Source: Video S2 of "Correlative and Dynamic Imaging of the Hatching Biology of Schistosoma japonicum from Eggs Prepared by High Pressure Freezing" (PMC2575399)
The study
The authors combine video microscopy of living eggs of the blood fluke Schistosoma japonicum with electron microscopy and lectin labelling of eggs, to study how the larva (miracidium) hatches.

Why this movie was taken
It is part of the basic description of hatching behaviour, and shows an egg described as activated, at a stage when the larva is still inside the shell. The eggs (Chinese mainland strain, Anhui Province) came from livers of infected mice, were kept 2 days in PBS at 4°C, then moved to aged distilled water to study hatching; the caption does not restate the medium for this clip. Single panel, light microscopy on an inverted microscope at 100× magnification with a colour video camera. No stain or fluorescent marker is described, so colours report no label. Recording was in real time; no clock, frame interval or scale bar is given, nor the time since transfer to water.

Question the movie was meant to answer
What, if anything, do the larva and the other contents of the egg do inside the shell at this stage?

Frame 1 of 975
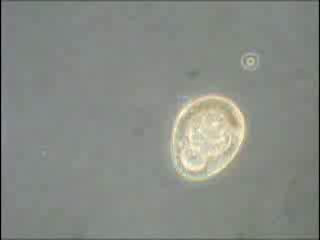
The egg of *Schistosoma japonicum* is a sealed capsule holding one larva, the miracidium. Its shell is a hardened, cross-linked protein wall with fine pores. Beneath it, other work describes a thin cellular envelope and, around the larva, fluid rich in secreted material. The miracidium is covered in ciliated plates and has body-wall muscles, gland cells at its anterior end and flame cells for osmoregulation. In host tissue it stays mostly quiet; fresh water, being dilute, is the main known trigger for activity and hatching, with warmth and light also helping in schistosomes. How the shell is finally opened is less settled: muscular pushing, ciliary beating, water uptake and larval secretions have all been proposed. This clip asks what the larva and the other contents do before that point.

Here the shell is still closed, its refractile outline unbroken around an oval egg. The granular mass in the middle is probably the miracidium, separated from much of the shell by a clearer peripheral space. Near one end lies a rounded body with a sharp refractile edge, which could be a fluid-filled vesicle or globule beside the larva, or one end of the larva itself. The authors call this egg activated, but one still frame cannot show movement, whether muscular or ciliary.

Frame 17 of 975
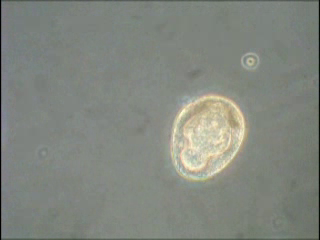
The larva looks like a single body held in a constricted posture. The rounded lobe's outline now runs through a narrow neck into the granular mass, so the lobe is more likely one end of the miracidium than the separate vesicle I had allowed for; which end, I cannot yet tell. The opening frame was blurred by compression, and once that clears the lobe, neck and shoulder keep their outlines, so no movement is established yet. A ring of circular muscle narrowing the body at the neck, with the fluid-filled tissues held on either side of it, would probably give this shape; a body folded to fit the shell could look similar.

The shell keeps its shape and the peripheral space remains, so nothing suggests that the larva is deforming the wall. Ciliary beating cannot be resolved here.

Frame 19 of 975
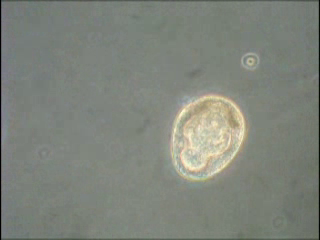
The larva holds its posture across these two frames. The rounded lobe, the narrow neck and the broad granular body keep the same outline and the same distance from the shell, and the shell itself is unchanged. In real-time video this is only a fraction of a second, so it cannot separate a muscle contraction being held from a larva at rest; body-wall movements in a miracidium could easily be slower than this, or come in bouts.

The whole field dims slightly, an imaging effect that says nothing about the egg. The constriction persists, which still fits a lobe continuous with the larva's body, but persistence alone does not show that circular muscle is actively producing it. Cilia and the finer contents of the peripheral space remain unresolved.

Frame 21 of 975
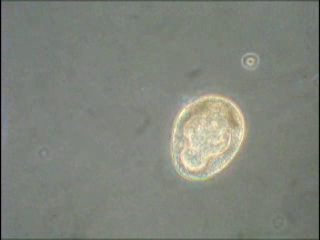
The miracidium still shows no measurable movement: its lobe, neck and granular body keep the same outlines and the same clearance from the closed shell. The largest differences lie in the empty water away from the egg and come from compression, so they say nothing about the larva.

This extends the still spell only by another fraction of a second. It argues against fast, continuous writhing at this moment, but not against slow body-wall contractions or activity in bouts. The granules in the peripheral space also stay in place, so no strong stirring of the fluid around the larva is visible. Weak ciliary currents could still go undetected at this magnification, particularly if that material is viscous or held in the envelope beneath the shell.

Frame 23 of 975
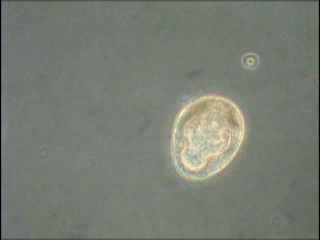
The miracidium stays still for another fraction of a second. Its lobe, neck and broad body keep their outlines, and the sharp edge along its flank keeps the same gap from the shell, so neither a body-wall contraction nor a roll of the larva is visible here. The whole field, egg and water alike, dims between the two frames, which is an imaging effect rather than a change in the egg.

The darker granular material between the larva's broad end and the shell also stays in place. Free-floating granules beside a strongly beating ciliated surface should shift, so either the cilia are quiet or beating weakly there, or this material is held, perhaps in the envelope lining the shell or in viscous secretion. These frames cannot decide between them. The "activated" state is therefore not continuous visible motion, though the still spell is too short to say whether movement comes in bouts.

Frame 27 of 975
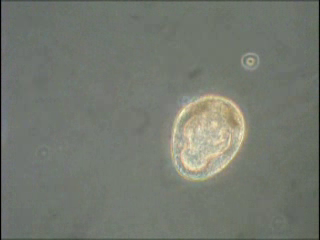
The miracidium remains quiet, with no body movement that stands out from the frame-to-frame flicker. Its lobe, neck and broad granular body keep their positions within the closed shell, and the bright inclusion inside the broad body stays put too. That internal landmark argues against a roll of the larva or a bulk shift of its tissues over this short interval. The slight softening of the edge near the neck is too small to count as circular muscle relaxing.

The dark material by the broad end also holds its place, so there is still no sign of strong fluid stirring around the larva. The bent, narrow-necked shape could be a resting posture imposed by confinement in the shell, or a contraction held by slow muscle tone. Telling these apart needs a visible change of shape.

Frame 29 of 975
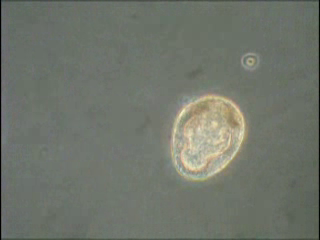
The miracidium and the shell around it stay unchanged over this further fraction of a second. The lobe, neck, bright internal inclusion and dark material by the broad end all hold their places, and the only clear difference is a further dimming of the whole field, an imaging effect.

The egg also shows no measurable swelling since the clip began, as the closed shell keeps its outline and the peripheral space its width. That says little about osmosis, because water entering through the shell pores would probably act over minutes, and a stiff wall could let internal pressure rise with almost no change in size. So far the larva shows only a quiet, bent posture.

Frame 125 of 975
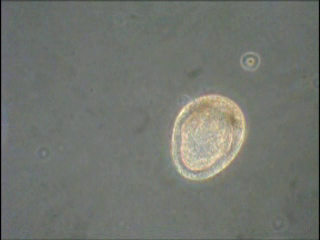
The miracidium is changing shape, slowly losing its constriction until lobe and broad body merge into one smooth oval. The neck widens steadily over about the first three-quarters of the interval, from roughly half the width of the broad body to about three-quarters of it, and the lobe's tip draws back from the shell by about a micrometre. The bright internal inclusion and dark material by the broad end stay put meanwhile, so this is hard to explain as a roll. More likely, circular muscle at the neck relaxes and body fluid and soft tissue fill the waist, the body shortening as it widens. The final loss of the notch looks quick, and the inclusion vanishes with it, but the shell outline changes at the same moment, so a focus shift probably makes this last step look more abrupt than it was.

The neck's loss makes a fixed shape imposed by the shell unlikely and favours a held contraction; my earlier "quiet" larva was probably active, but too slowly for such short intervals. The shell does not bulge, so the larva is displacing peripheral fluid, with no visible strain on the wall.

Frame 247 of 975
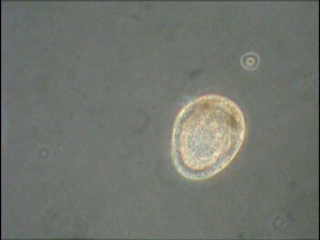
The miracidium mostly holds its relaxed, oval posture, so the loss of the neck was not a brief phase of a fast squeezing cycle. The constriction does not return. The faint remaining notch on its flank smooths out early, which would fit the last of the circular-muscle tone easing, and any later drift of the narrower end away from the shell is barely above flicker.

A bright inclusion reappears early in about its former place and persists. If it is the same one, I made too much of its disappearance: a focus change or brief tilt is likelier than a lasting roll. The dark material by the broad end stays there, although its finer patches vary without a consistent direction, so they do not demonstrate ciliary stirring.

The larva therefore seems to alternate slow shape change with long holds, though one transition cannot establish a rhythm. The shell remains closed and undistorted.

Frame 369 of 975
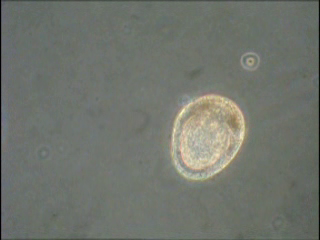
The miracidium keeps its relaxed oval shape, but the contents around its broad end now rearrange. The compact dark patch near the shell there gradually loses definition and becomes part of a wider, diffuse band. Most of this happens in the first half of the interval, and the band then persists. The larger dark patch beside it stays near the shell but changes outline. At least some of this material is therefore probably mobile rather than fixed to the envelope, as I had thought possible. Slow displacement by the larva's broad end, or gentle ciliary stirring, could spread it; a focus change could contribute, though the larva's opposite end stays sharp and shifts only by about a micrometre.

Fine bright lines also become clearer between the larva's flank and the shell. They may be folds or edges of the inner envelope, but cannot be identified as cilia here. The neck does not re-form and the shell stays closed and undeformed, so internal rearrangement continues without visible pushing on the wall.

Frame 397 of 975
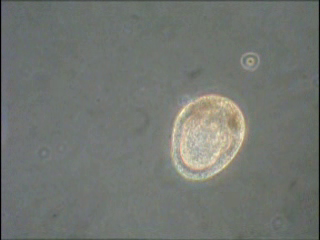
The miracidium starts to change shape again after its long hold: one flank draws in beside the narrower end, so a shoulder stands out where the oval had been smooth. The change builds gradually and is clearest at the end of the interval, while the opposite flank moves little. Local contraction of the body-wall muscles, with tissue and fluid pushed into the neighbouring shoulder, would probably do this. The indentation lies in the region of the earlier neck, so it may be a second constriction beginning, but it is still shallow and one-sided; a bend or slight tilt could look similar.

The bright inclusion in the broad body stays in place, which argues against a large roll. The main dark patch also remains near the shell with only small changes of outline, so the earlier spreading of material does not continue clearly. The shell keeps its shape, and the larva's movement is still absorbed by the peripheral space.

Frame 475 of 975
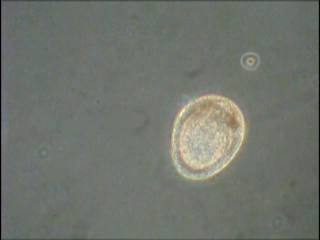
The miracidium lets its one-sided indentation go and returns to a smooth oval, so the shoulder I thought might begin a second constriction did not develop into a neck. The shoulder persists through roughly the first third of the interval, then the drawn-in flank fills out and stays filled, while the opposite flank keeps its clearance from the shell. Probably the local body-wall muscle relaxed and fluid and soft tissue moved back into the waist; a small bend or tilt reversing would look similar. This second, weaker shape change supports bouts of partial contraction, but two events do not make a rhythm.

At the end, the bright inclusion in the broad body fades into the granular tissue and the neighbouring dark patch becomes narrower and streakier. Both change together and late, so a slight tilt of the larva or a focus change explains them better than ciliary stirring. The shell remains closed, with no sign of bulging.

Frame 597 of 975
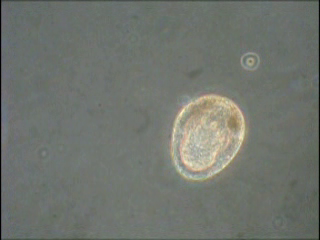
The miracidium is now contracting repeatedly. One flank draws in beside the narrower end early in the interval, largely fills out by the middle, then draws in again and more deeply by the end, leaving a clear shoulder. The second indentation is joined by a slight narrowing of the opposite flank, and the narrower end reaches a little closer to the shell. Narrowing with lengthening is what circular muscle squeezing a fluid-filled body would probably produce, and it makes a simple sideways bend less likely. The returning indentation in the same region strengthens the case for bouts of contraction, though their spacing is still irregular.

The bright inclusion reappears early and the dark patch becomes compact again; both persist through the relaxation, so their earlier fading was probably a temporary tilt or focus change rather than dispersal. The shell stays closed and undeformed. The larva is therefore working its body wall within the peripheral space, without visibly straining the shell.

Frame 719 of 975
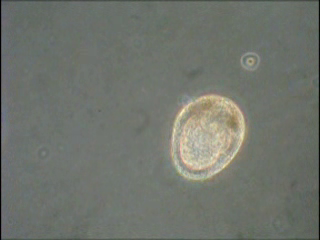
The miracidium completes one contraction and lets it go. The waist tightens a little further at first, with both flanks drawn in so that a short neck again sets off the narrower end. It then fills out over about the next third of the interval, and the larva stays a smooth oval. As the neck disappears, the narrower end draws back slightly from the shell, by about a micrometre. Narrow-and-long giving way to wide-and-short is what a fluid-filled body of nearly constant volume should do when circular muscle relaxes, perhaps with longitudinal muscle helping. The two-sided neck makes a simple bend less likely.

The bright inclusion and the dark patch by the broad end stay recognisable in about the same places through both the contraction and the relaxed hold, so a roll of the larva is unlikely to explain the change of waist. The shell shows no strain or opening, so these squeezes mainly shift fluid in the peripheral space.

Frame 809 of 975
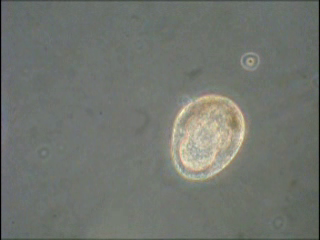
The miracidium contracts again, and this time a full two-sided neck forms from the relaxed oval. The oval holds for roughly the first third of the interval; one flank then dents, the opposite flank follows, and the waist deepens to the end. The neck sets off a rounded lobe, supporting the idea that the larva was already holding a contraction in its opening posture, but this lobe is larger and the waist broader than then, so the squeeze sits nearer the middle of the body. A zone of circular muscle tightening is the likeliest cause, and the zone need not be the same each time. The lobe's tip moves slightly toward the shell, by about a micrometre, while granular tissue becomes clearer toward the broad end, so displaced fluid and tissue may go both ways.

The bright inclusion remains recognisable as the neck deepens, although brighter tissue gathers around it, which again speaks against a large roll. The dark patch beside it stays compact near the shell, while the other dark area grows more diffuse, through displacement or a tilt. The shell remains closed and undeformed.

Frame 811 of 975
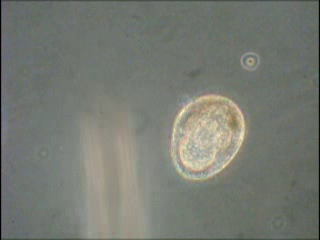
The miracidium inside the shell holds its contracted, two-sided neck, as expected over a fraction of a second for body-wall movements this slow. The new event is outside: a fast body, probably an already hatched miracidium, swims past the egg. It had only begun to blur the edge of the field in the previous frame and now appears as a long double streak, longer than the egg yet narrower than it. Two parallel edges smeared lengthwise are what a larva-sized swimmer would leave during one camera exposure. Free *S. mansoni* miracidia swim at 2.2 to 2.4 millimetres per second [PMC3040701], driven by cilia, and *S. japonicum* miracidia are about 75 to 110 by 30 to 50 micrometres [PMC7542450]; both fit roughly. Drifting debris is unlikely, as nearby particles stay put, but the blur hides any cilia or body shape, so the identity remains a guess.

If it is a miracidium, the conditions here support hatching, and this egg is simply at an earlier stage. The enclosed larva and closed shell show no immediate response to the passing body.

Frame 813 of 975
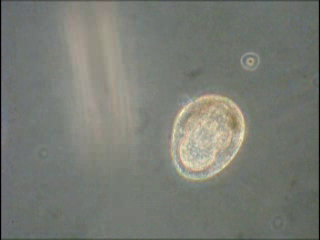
The free swimmer carries on past the egg in one sustained run and is already leaving the field, while the enclosed miracidium keeps its contracted neck. The blurred double streak has moved ahead by more than an egg's length within one or two frames, and it continues the line of its first appearance, bending only slightly away from the egg. Such directed progress, while nearby particles stay still, supports active swimming over drift or bulk flow. If the egg is the usual 80 to 90 micrometres long and the video runs at ordinary rates, the speed is a millimetre or more per second and the body roughly 50 micrometres wide. Both suit a hatched miracidium driven by its ciliated plates, though blur still hides the cilia.

The egg is not shifted by its passage, and the larva's lobe, waist and dark patch hold. That suits a slow muscular contraction being held, but the interval is too short to exclude a delayed response.

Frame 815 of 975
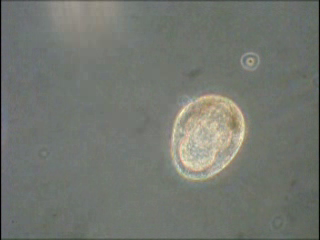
The free swimmer keeps its pace and has almost left the field, while the enclosed miracidium goes on holding its contracted neck. Only a faint trailing blur of the swimmer remains. Its rear has advanced by a little more than an egg's length over the two frames, along nearly the same line, with no sign of slowing or turning. At ordinary video rates and a usual egg size, that is again a millimetre or more per second, so continuous ciliary propulsion by a hatched miracidium remains the likeliest explanation, though the body itself was never resolved.

The egg and nearby particles stay where they were, so the swimmer leaves no detectable wake at this distance, as expected for a small body in water, where viscosity quickly damps the flow. The enclosed larva's lobe, waist and dark patch are unchanged, so its slow muscular contraction continues without an immediate response to the passage.

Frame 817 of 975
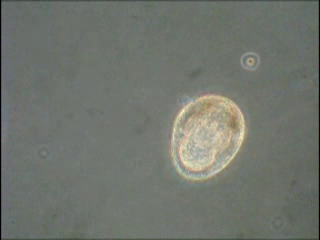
The free swimmer has now left the field, and the enclosed miracidium still holds its contracted neck. The last blur is gone within a frame, so the whole passage took only about six frames, a fraction of a second at ordinary video rates. The enclosed larva's own contractions build over tens of frames. If the swimmer was a hatched miracidium, as I guess, this contrast would fit two different motors: ciliary beating for locomotion in open water, and slow body-wall muscle for shape change inside the shell.

The larva's lobe, waist and dark patch stay in place, and the slightly softer edge beside the neck is no larger than compression flicker. The shell remains closed, and the egg and the particles beside it have not moved, so the passage left no lasting disturbance. The contraction began before the swimmer appeared, so the swimmer did not trigger it.

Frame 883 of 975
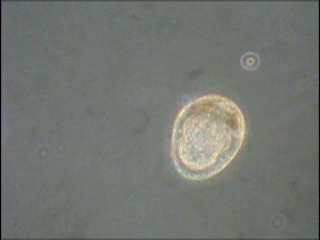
The miracidium first makes a quick internal jerk, then shortens, and only later begins to release its neck. Within a few frames of the swimmer leaving, the dark material beside the broad end is displaced by about two or three micrometres along the shell and the broad body's tissue shifts with it by about a micrometre; both return almost as fast, all in roughly a second, while the shell and nearby particle hardly move. This is the fastest internal movement of the clip so far. A brief body-wall twitch or partial roll would probably do it, and the waist eases slightly as it happens. A delayed response to the swimmer is possible, but a single coincidence cannot show one.

The broad end then gains a distinct rounded edge and draws back from the shell while the waist stays fairly narrow. The waist fills from both flanks only in about the last third, leaving a shallow notch and a more compact larva. Longitudinal muscle pulling in the broad end, followed by easing circular muscle at the neck, would probably do this; a tilt could account for part of it. The dark material forms a clearer arc outside the withdrawn end, so it is probably in the space around the larva or its envelope. It also moves with the larva and springs back, so it is not rigidly fixed to the shell, which stays closed and undeformed.

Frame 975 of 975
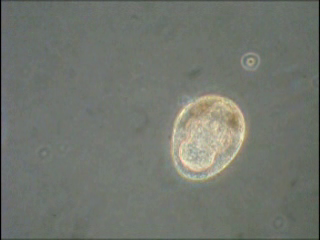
The miracidium relaxes a little further and then contracts again, ending the clip with a full two-sided neck. The shallow notch left by the last contraction persists at first and nearly smooths out by mid-interval. The flanks then draw in together and the waist deepens quickly over the final third, setting off a rounded lobe. This neck lies closer to mid-body, and its lobe is larger, than in the opening posture, so contraction recurs in the same half of the larva but not at one fixed ring. Neighbouring circular muscles, probably with local longitudinal muscle, may be recruited in different combinations to squeeze the fluid-filled body.

As the neck tightens, the lobe's tip extends toward the shell by about a micrometre, while the broad end loses its distinct edge and granular tissue reaches between the two dark patches. Tissue is therefore probably displaced both ways from the waist, although a faint rounded contour at the broad end earlier could be a separate globule or an out-of-focus part of the larva, making that end's earlier withdrawal less certain.

At this stage, then, the larva performs mostly slow, irregular bouts of contraction and shifts the surrounding contents, while the shell stays closed and undeformed. Hatching itself is not shown, and ciliary activity inside remains unresolved.

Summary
The *S. japonicum* miracidium is a soft, fluid-filled larva inside a stiff, closed shell. Its body-wall muscles probably reshape it by squeezing tissue and fluid from one region to another, and the surrounding space absorbs the movement. The larva began with a narrow neck setting off a small rounded lobe, held through frames 1–29, and filled it in gradually to a smooth oval by frame 125. After a long hold, one flank drew in weakly around frame 397 and released by 475. Stronger contractions followed: one peaked near frame 520 and refilled by about 555, another deepened by 597 and relaxed by 719, a full neck formed by 809 and was largely released by 883, and another closed the clip at 975. Each clear squeeze pushed the lobe's tip about a micrometre toward the shell and each release drew it back. A fast swimmer, probably a hatched miracidium, passed at about frames 809–815; between frames 819 and 843 the larva and the dark material beside its broad end jerked and returned. The shell never opened or visibly deformed.

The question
The movie answers the question partly. The larva is active inside the closed shell: it makes mostly slow, irregular contractions separated by holds, shown by necked frames 1–29, 809 and 975 against the oval at 125–369 and 719, and one quick jerk at about frames 819–843. The other contents also move. The dark material spreads slowly between frames 247 and 369, and during the jerk it shifts with the larva and springs back, which shows that the larva can displace it; for the slower changes, gentle ciliary stirring and changes of focus or tilt cannot be excluded. Ciliary beating is unresolved. In the related *S. mansoni*, larvae still in the egg were described as non-motile, with a kinase that suppresses swimming active at their ciliated surface [PMC3040701], so quiet cilia before hatching would be plausible. Hatching is not shown. Another movie of the study, of what looks like the same egg in the same field, shows the shell rupturing after the larva rotates, so this egg was probably viable. Without an unactivated egg for comparison, the movie cannot show that this behaviour defines activation.

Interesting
1. The neck recurs in the same half of the larva but not at one fixed level: the opening neck lies nearer the lobe's tip, by about a tenth of the larva's length, than the later ones. In *S. mansoni* miracidia circular and longitudinal muscles form a grid over the body wall [PMC11349301], so different circular fibres could be recruited each time; confinement may also favour that half. I am fairly confident of the shift, but not its cause. Actin staining of fixed larvae, and filming larvae freed from their shells, would test this.

2. Contractions are stronger and more closely spaced after about frame 475 than before. Activity may be building toward hatching, but one egg and so few events make this weak evidence. Long recordings of many eggs through hatching, with timed transfer to water, could show whether the rate rises.

3. The larva's quickest movement began only a few frames after the probable free miracidium had passed. It may be a delayed response to the disturbance or a coincidence; one event cannot tell. Repeating the passage, or moving a bead of similar size past many eggs, would show whether jerks follow more often than chance. The swimmer, if it is a miracidium, also suggests that eggs in one preparation hatch at different times; high-speed imaging would settle its identity.

